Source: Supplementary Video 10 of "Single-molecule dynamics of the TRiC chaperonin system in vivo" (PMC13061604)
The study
The authors track single molecules in living human U-2 OS cells to examine how the chaperonin TRiC and its co-chaperone prefoldin (PFD) interact with newly made proteins, including actin, during and after translation.

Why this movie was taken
It is one of a set of close-up two-colour movies following a chaperone near its client over time, here PFD in the post-translational actin assay. Magenta: PFD, HaloTag on subunit PFD4, JF646 dye; only about 9% of PFD molecules are labelled, so most are invisible. Green: translated β-actin carrying a C-terminal SunTag array bound by a GFP-tagged antibody fragment; in this assay an Xbp1u+ arrest sequence keeps actin tethered to the ribosome, slowing its diffusion. No drug treatment or actin mutation is mentioned. Single merged panel, a small cropped region, simultaneous two-camera TIRF (depth under 500 nm), so spots can leave focus. Acquisition used 50 ms exposures; the clip's real duration and playback speed are not stated. Scale bar in the caption 500 nm.

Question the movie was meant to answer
How does labelled PFD move relative to a translated actin spot over time, and when, if at all, do the two colours coincide?

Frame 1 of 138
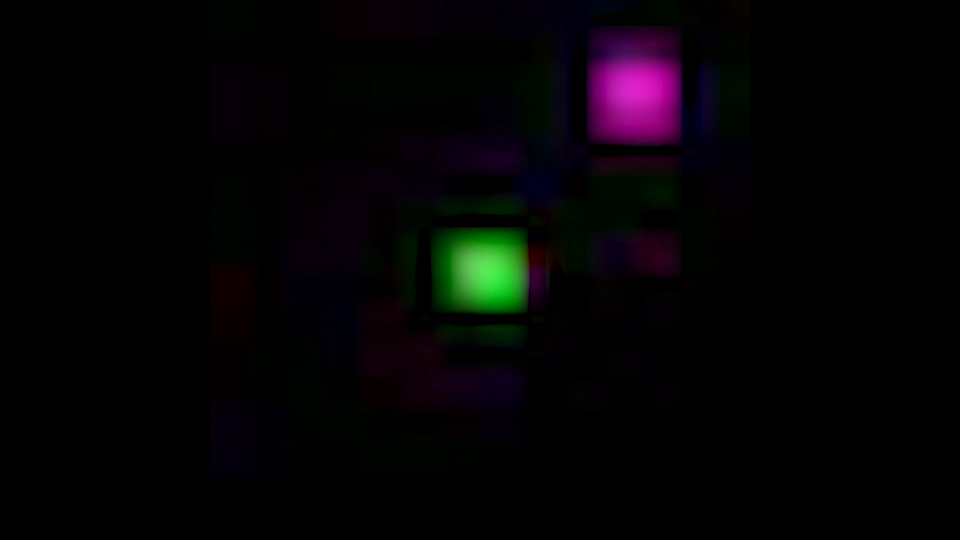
Β-Actin cannot reach its native fold unaided. In the established pathway, prefoldin (PFD), a six-subunit, jellyfish-shaped chaperone, holds unfolded actin between its tentacles and hands it to TRiC, whose ATP-driven chamber closes around the chain so it can fold. Here the actin sequence has already been translated and should lie outside the ribosome's exit tunnel, but the Xbp1u+ arrest peptide keeps it tethered. The ribosome's bulk slows the client enough to follow, while the SunTag array gathers many GFP-antibody fragments onto it. The experiment asks whether PFD visits such a completed chain by brief, repeated encounters or by lasting binding.

At the start, the labelled PFD and the actin are apart. Each gives one compact spot, probably a single PFD complex and a single ribosome-tethered actin, and their centres lie more than two spot-widths apart. Each spot is blurred by diffraction to far more than the molecule's true size, so this gap is much too wide for direct contact: this PFD is not holding this actin. The actin is not necessarily unattended, though, since about 91% of PFD is dark and TRiC is unlabelled. One frame cannot show whether the PFD is approaching, leaving or merely diffusing past.

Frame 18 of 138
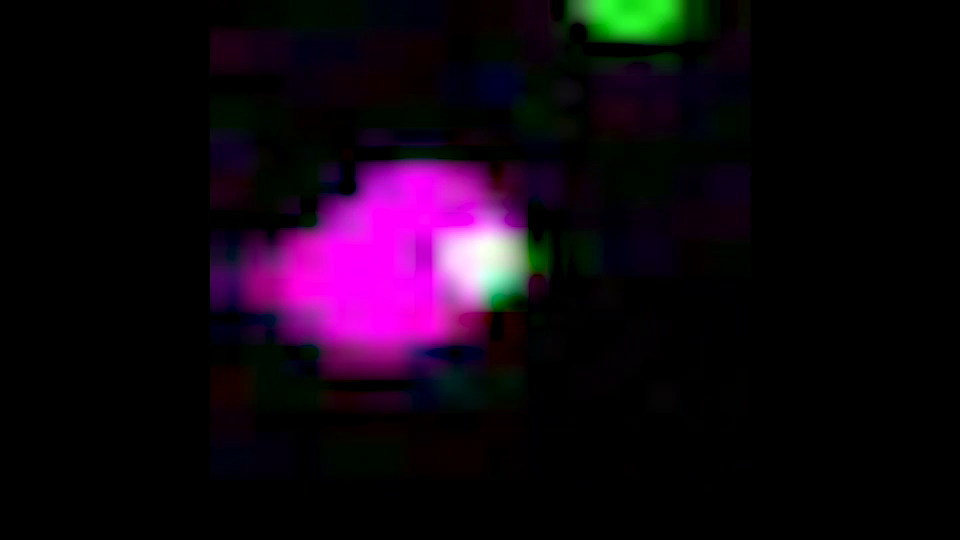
A labelled PFD has now reached the tethered actin, the first possible encounter in this movie. The first PFD flickers and drops out early, having left the thin illuminated layer, diffused out of the crop, or blinked or bleached. The actin, slowed by its ribosome, stays almost in place. A faint PFD signal then shows beside it, strengthens until it abuts the actin, and in the next image lies almost on top of it, compact and with its centre only about a quarter of a spot-width away. Nothing links this arrival to the first PFD, so it may be a different complex.

That close fit lasts a single image and does not yet prove binding. PFD then becomes much broader, and its centre moves steadily off to one side until it is about a spot-width from the actin, with only its outer part covering the client. A single PFD held by actin should stay centred on it, so this one is probably diffusing close by, or a second complex has joined. The signal is too broad for one stationary molecule, which suggests movement during the exposure or several labelled PFDs, though display saturation exaggerates its width. Other actins have appeared at the edge of the region, without labelled PFD.

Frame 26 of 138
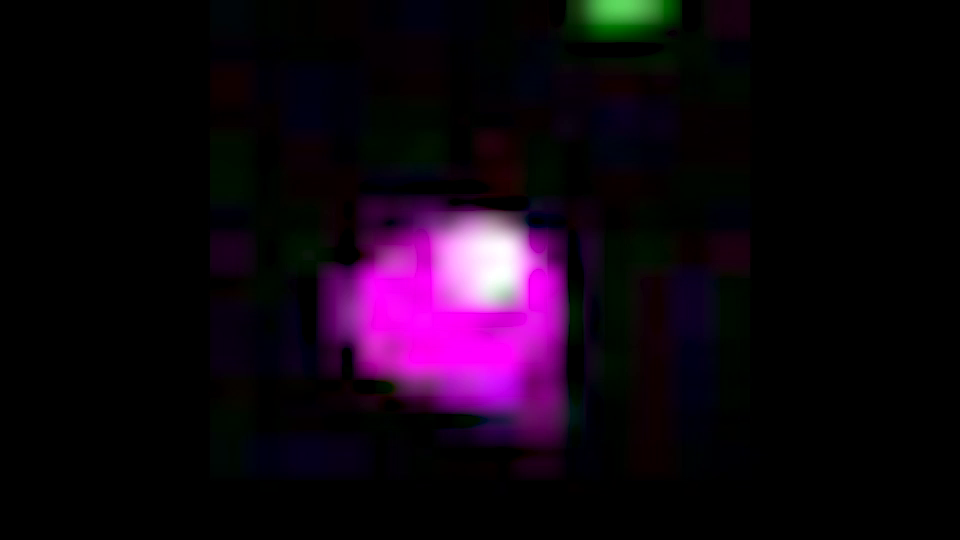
The labelled PFD stays with the tethered actin and ends closer to its centre, so a lasting encounter is now more plausible than at frame 18. Its signal begins mostly to one side of the actin, then shifts around and toward it until the actin lies well inside the PFD's outline, though still off-centre. A free complex of PFD's size would probably diffuse out of so small a region within an exposure or two. If successive frames are close to successive exposures, its lingering suggests that something slows it, so my earlier reading of a PFD merely diffusing past looks weaker.

The slowing partner could be the actin, its ribosome or an unrelated nearby structure. Against firm binding, the offset changes direction, and the actin dims sharply for a moment while PFD stays bright, although display saturation could hide a matching PFD loss. The actin soon recovers, so this is not a departure. The second actin remains without visible PFD.

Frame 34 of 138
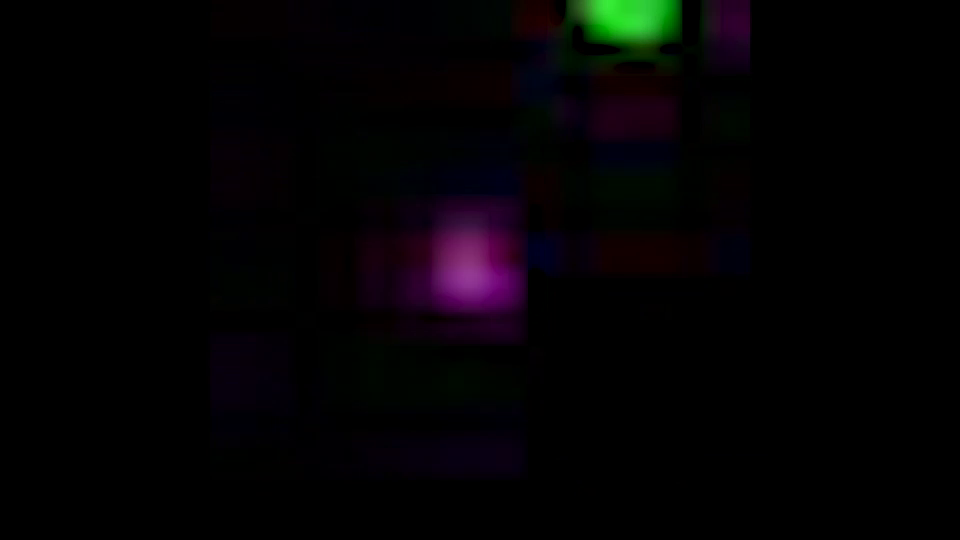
The PFD and the actin stay together for most of this interval, then both nearly vanish in one step, which could be a PFD-actin complex leaving the illuminated layer as a unit. Until then the actin hardly moves, and PFD overlaps it continuously, reaching to the same side of it each time. That steadier offset suits a slow or tethered partner better than a passer-by, though imperfect alignment of the two cameras could contribute. Early on, however, the actin again dims sharply for one image while PFD stays bright, so the two signals do not always rise and fall as one.

The second actin stays bright, so the light exciting GFP did not fail; no other strong PFD is present at that moment to test the PFD excitation in the same way. Bleaching is an unlikely cause, because the PFD dye and many GFP fragments would have to fail at once. Separate departures, or a brief shift in depth, remain possible, and a faint trace of both signals persists at the actin's position, so I cannot yet call this dissociation or release.

Other actins, without clear PFD, appear and move between frames, one touching the pair just before the loss. They are much more mobile, so perhaps some are untethered; nothing shows that contact caused the loss.

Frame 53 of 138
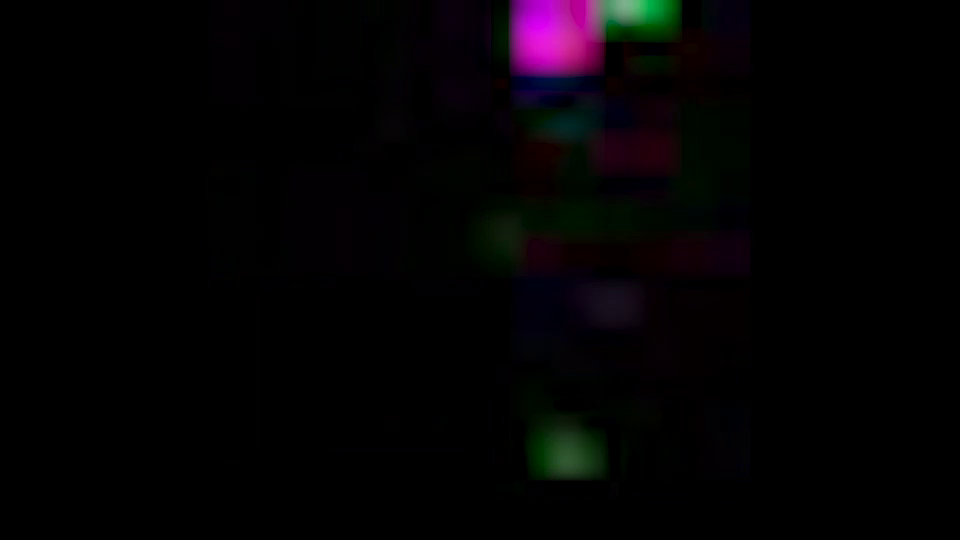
The labelled PFD and the first actin now part, and the order shows the actin outlasting its PFD. The loss at frame 34 was temporary, so my reading of a complex leaving as a unit was wrong: both signals return at the same place, PFD first and the actin more slowly. Over several images they overlap well, at first with centres only about a third of a spot-width apart. PFD then moves across the actin, from one side to the other, and weakens to a trace at the actin's far edge as the actin brightens. Because the separation begins as movement, dye bleaching or blinking alone does not explain it. It fits PFD leaving, or only passing, while the client stays on its ribosome, although dark PFD could remain bound.

Weaker PFD signals then appear three more times on that side of the actin, at the edge of the first client or separated by a gap, perhaps further short approaches or one PFD lingering nearby. The actin itself flickers, fading out twice and ending almost invisible, probably by moving in and out of the illuminated layer.

PFD also strongly overlaps another actin, near or identical to the second one, for a single image. Over the last few frames a PFD persists alongside the second actin, mostly abutting it with only a narrow overlap at times, which shows proximity, not yet binding.

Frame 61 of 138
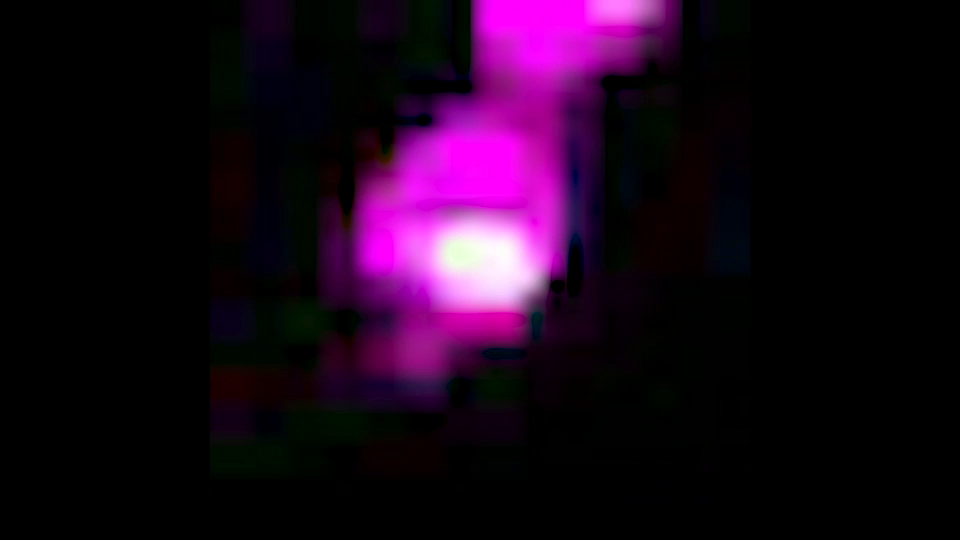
PFD returns to the first actin's site, stays there, and ends overlapping both actins. The first actin brightens again at once, so its fading at frame 53 was temporary, with only a weak PFD signal at its edge. PFD then fills the site while actin is barely detectable, until actin reappears strongly inside the PFD signal, with centres only about a fifth of a spot-width apart. That is as close as any coincidence so far, and the brightest of the well-centred ones. In the next image actin is missing again while PFD is unchanged, and then it is back, more off-centre.

PFD persisting through these absences of actin is hard to explain by one stable pair, which should dim together. Perhaps the actin moved deeper while PFD was held by a neighbour, possibly another ribosome's actin chain on the same mRNA. The broad PFD signal may mean several labelled complexes, although display saturation widens it, and the shifting offset still leaves direct binding unproven.

The second actin and its PFD fade and return, now overlapping. Every fifth frame of the clip repeats the one before it, so encounters, including the lingering I stressed at frame 26, are about a fifth shorter than frame counts suggest; their real duration is still unknown.

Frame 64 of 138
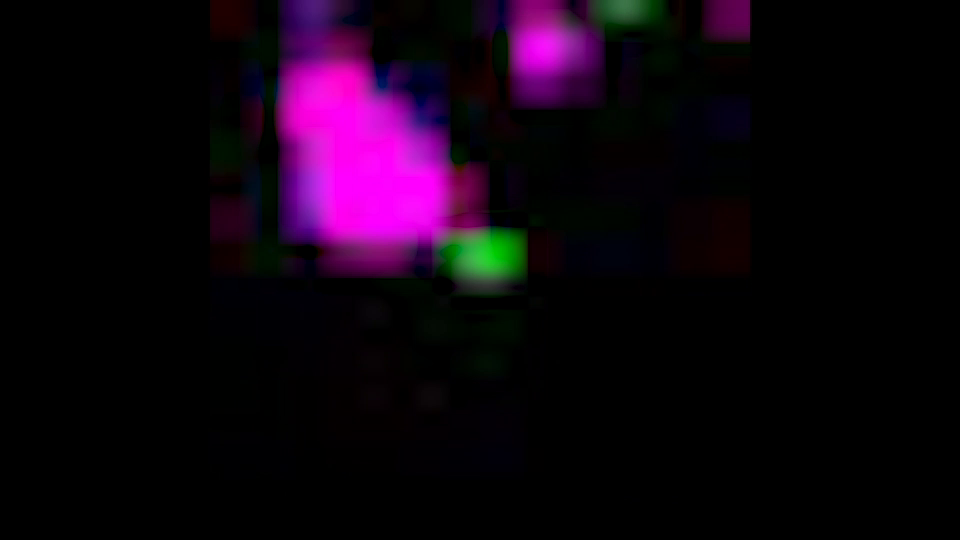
The labelled PFD separates from the first actin in one clear movement. The pair at first holds its close overlap; the actin then dims while still inside the PFD signal, and one step later PFD has shifted by well over a spot-width, leaving its centre about two spot-widths from the actin and its edge barely reaching it. The actin is bright again at its old site. Because PFD stays bright while displaced, bleaching or blinking alone cannot explain this parting, as was also true of the crossing seen before frame 53. A fixed camera misalignment would not change the offset either.

This fits PFD releasing the client, or never having held it, and it weakens the idea of one firmly bound pair. PFD's elongated signal could mean motion during exposure or several complexes, so one PFD might have been replaced by another.

Another actin flashes nearby for a single frame. The second actin and its PFD also part, returning to adjacent rather than overlapping positions.

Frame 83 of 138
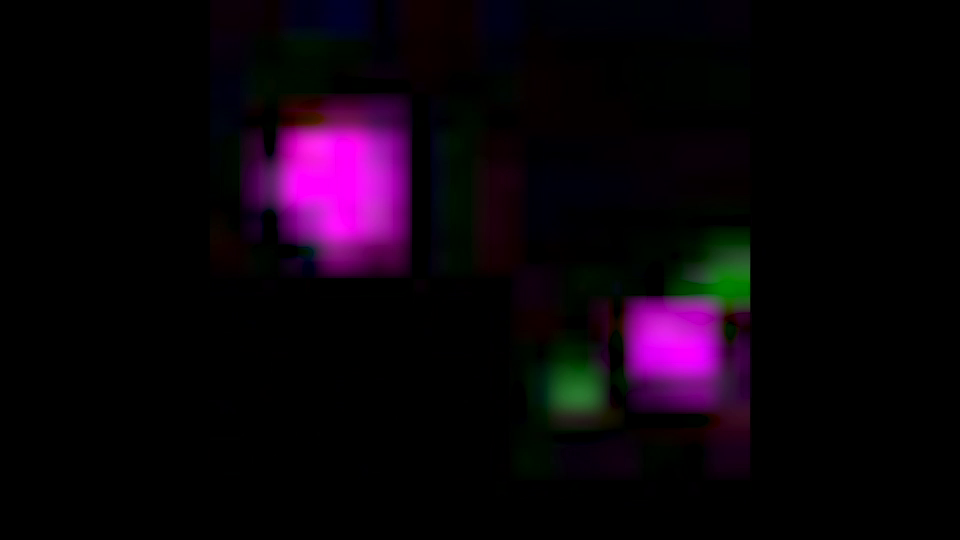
The labelled PFD settles near its displaced site while the first actin comes and goes, so something other than that actin probably holds it there. At first PFD changes size and position from image to image, and a clear gap opens between the two. It then keeps nearly one place as the actin vanishes and returns several times, sometimes at PFD's edge, before disappearing again by the end. Because PFD stays bright through these absences, frame 64's "never having held it" reading gains ground over release of a bound client. PFD might instead be held by an unseen client or ribosome, or its place might be refilled by successive complexes.

GFP-labelled actin then visits the held PFD itself. For one image a large, very bright actin signal spreads from the first actin's site across much of the PFD. A small pale patch remains well inside PFD over the next two images, its centre about a third of a spot-width from PFD's, while the first actin lies alongside. This could be another chain, or several, passing over PFD, but it is gone by the end.

A separate PFD passes close beside the first actin early on, for a single image, without overlapping it. The second actin's PFD brightens, then disappears while that actin remains, another parting or dye loss. By the end, a different PFD lies between two actins, close to both but centred on neither.

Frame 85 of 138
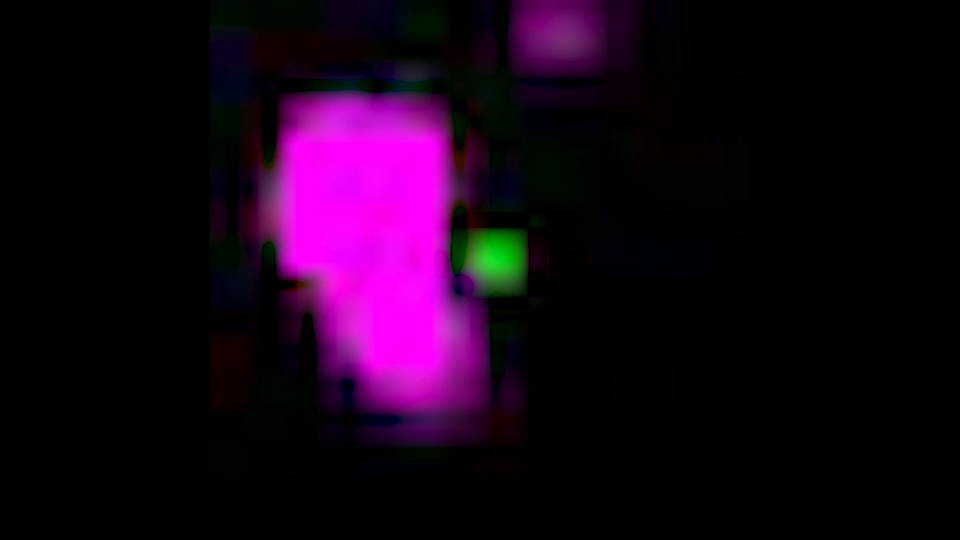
Labelled PFD accumulates or spreads beside its long-held site, while the looser grouping of one PFD between two actins breaks up. That PFD and both actins are gone one frame later, so their proximity was brief and gives no sign of stable binding. The remaining PFD stays bright through the loss, ruling out a general failure of the PFD excitation.

PFD then forms two joined bright lobes, one at the old site and one nearly two spot-widths away. A single complex moving during the exposure would divide its light along its path. Here the old site stays intense as the new lobe appears, so two or more labelled complexes are more likely, although saturation limits that comparison. They may be visiting neighbouring clients, perhaps on one polysome, but no actin is visible inside either lobe.

An actin, possibly the first one returning, now abuts the PFD without coinciding with it. Another, weaker PFD appears alone.

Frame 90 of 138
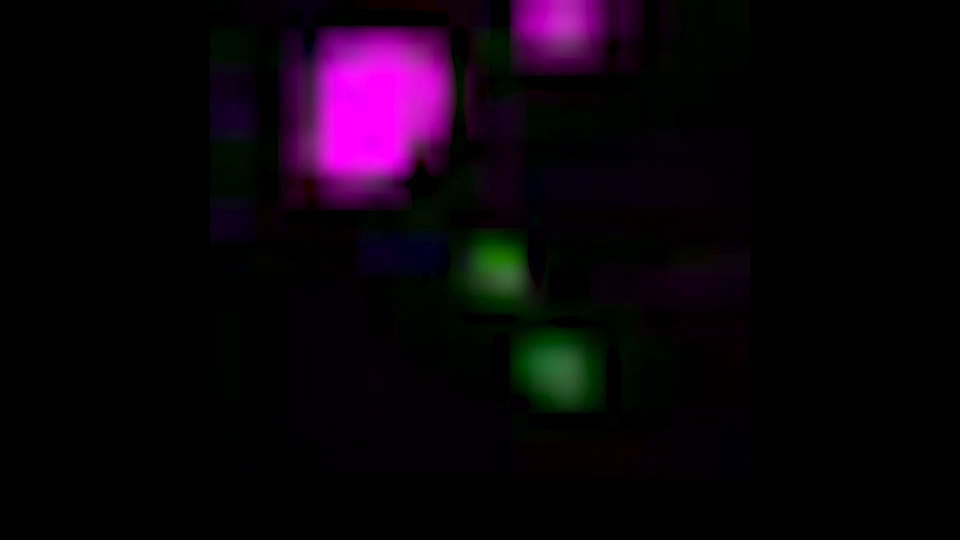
The labelled PFD loses its hold on the long-occupied site, while the actin beside it keeps its place, so the two behave as neighbours rather than a bound pair. PFD's two lobes first merge into one elongated signal, then shrink to a compact one, as if one of several labelled complexes left or bleached. In the last step PFD shifts by about a spot-width, ending dimmer and about half a spot-width further from the actin than when it was compact, across a clear gap. It may have moved, or a different complex may have replaced it.

The actin drops out at first, then returns at the same spot and brightens sharply, with PFD at most touching its edge, before dimming again. Returning to one place suits a ribosome-held client moving in and out of the illuminated layer. Its brightest moment brings no overlap with PFD, although dark PFD could still be bound.

A separate PFD stays at the crop's edge throughout and brightens and broadens there for a single image, perhaps by moving further into view or by several complexes coming together. Another actin ends nearby without visible PFD.

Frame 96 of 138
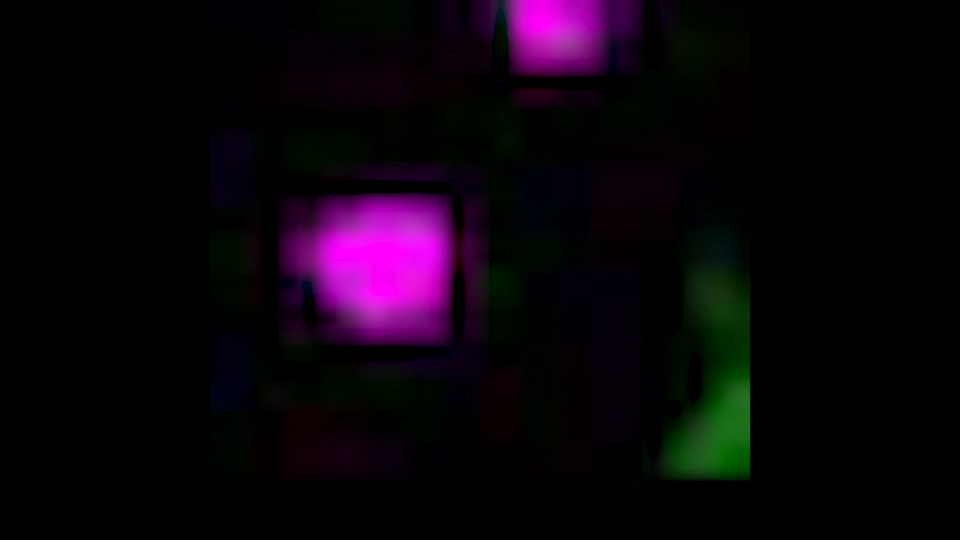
The labelled PFD now travels slowly through the cytosol, independently of the first actin. Over successive images it shifts by steps of roughly a third to most of a spot-width, mostly in one direction, and ends about two spot-widths from where it began. The path brings it nearer the actin's site, to about one and a half spot-widths, but never onto it. Meanwhile the actin vanishes, flares at its old site, dims there and is lost again, with a clear gap from PFD whenever both are visible. The actin's unchanged position and another PFD holding steady at the crop's edge rule out stage drift.

A free complex would probably leave so small a region within an exposure or two, so this PFD is probably attached to something bulky that itself moves, such as a ribosome carrying a client without SunTag. That revises my fixed anchor of frame 83, though replacement by successive complexes remains possible.

A further PFD appears twice, briefly, at the far edge. An elongated actin signal, one moving chain or two unresolved ones, enters there only once that PFD is gone, so no new coincidence occurs.

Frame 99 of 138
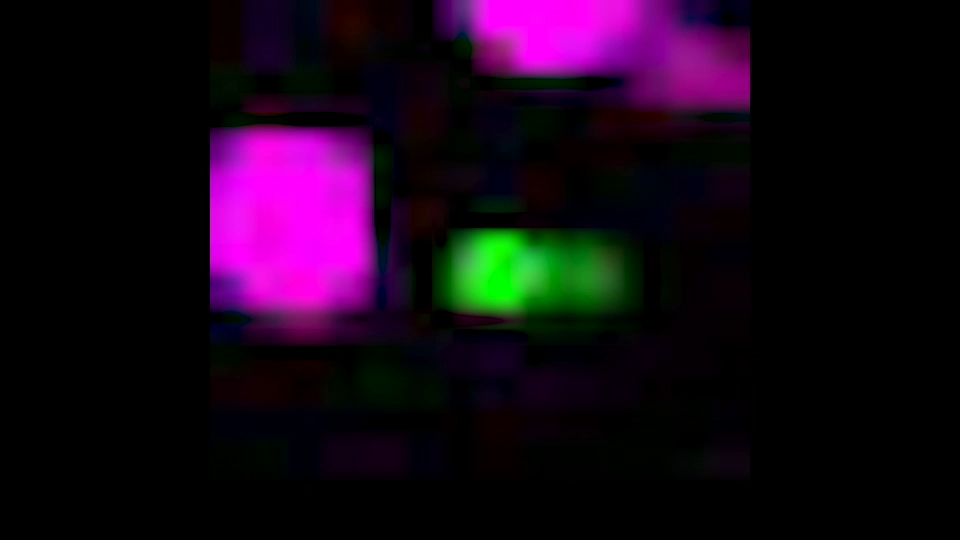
The labelled PFD jumps away from the first actin just as that actin returns, so the two still behave independently. PFD first hardly moves, its earlier run having stopped, while a weak actin signal reappears across a narrow gap. PFD then shifts by more than a spot-width in one step, as the actin brightens at nearly the same place, so their centres go from under two to about three spot-widths apart. This larger jump fits a carrier moving less evenly than frame 96 suggested, or replacement by another complex. The PFD signal also broadens and reaches the border of the crop, but the PFD at another edge broadens too, so a shared imaging change is as likely as both gaining complexes.

The actin now has a dimmer extension pointing away from PFD. The actin at the far edge is gone by then, so it may have moved in beside the first; alternatively, a new chain arrived or one chain moved during the exposure. Another PFD appears at the far edge, without actin.

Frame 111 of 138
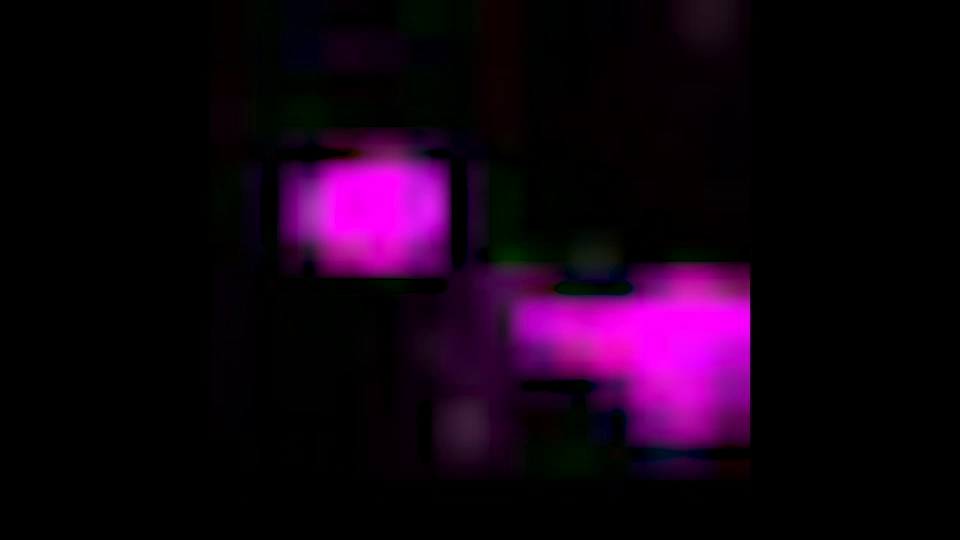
The labelled PFD and the first actin hold separate positions for most of this interval, as if each were tethered to its own slow partner. A narrow gap separates their edges, with centres more than two spot-widths apart, while the actin brightens and dims in place, apart from one image in which it is missing. PFD hardly shifts after the jump at frame 99, so it now looks more like wandering around an attachment than sustained travel. The actin's extension is soon gone, so it was probably a mobile second chain passing by.

The end is abrupt: PFD becomes more compact and steps about a whole spot-width back toward the actin's site just as the actin drops from view. One of several labelled complexes may have left, shifting the signal's centre, or a different PFD may have taken over. No actin shows inside it, so the approach is not evidence of capture.

PFD also gathers as a broad, uneven signal on the other side of the actin's site, probably from several complexes. Its edge reaches that site only once the actin is almost invisible, so binding cannot be tested.

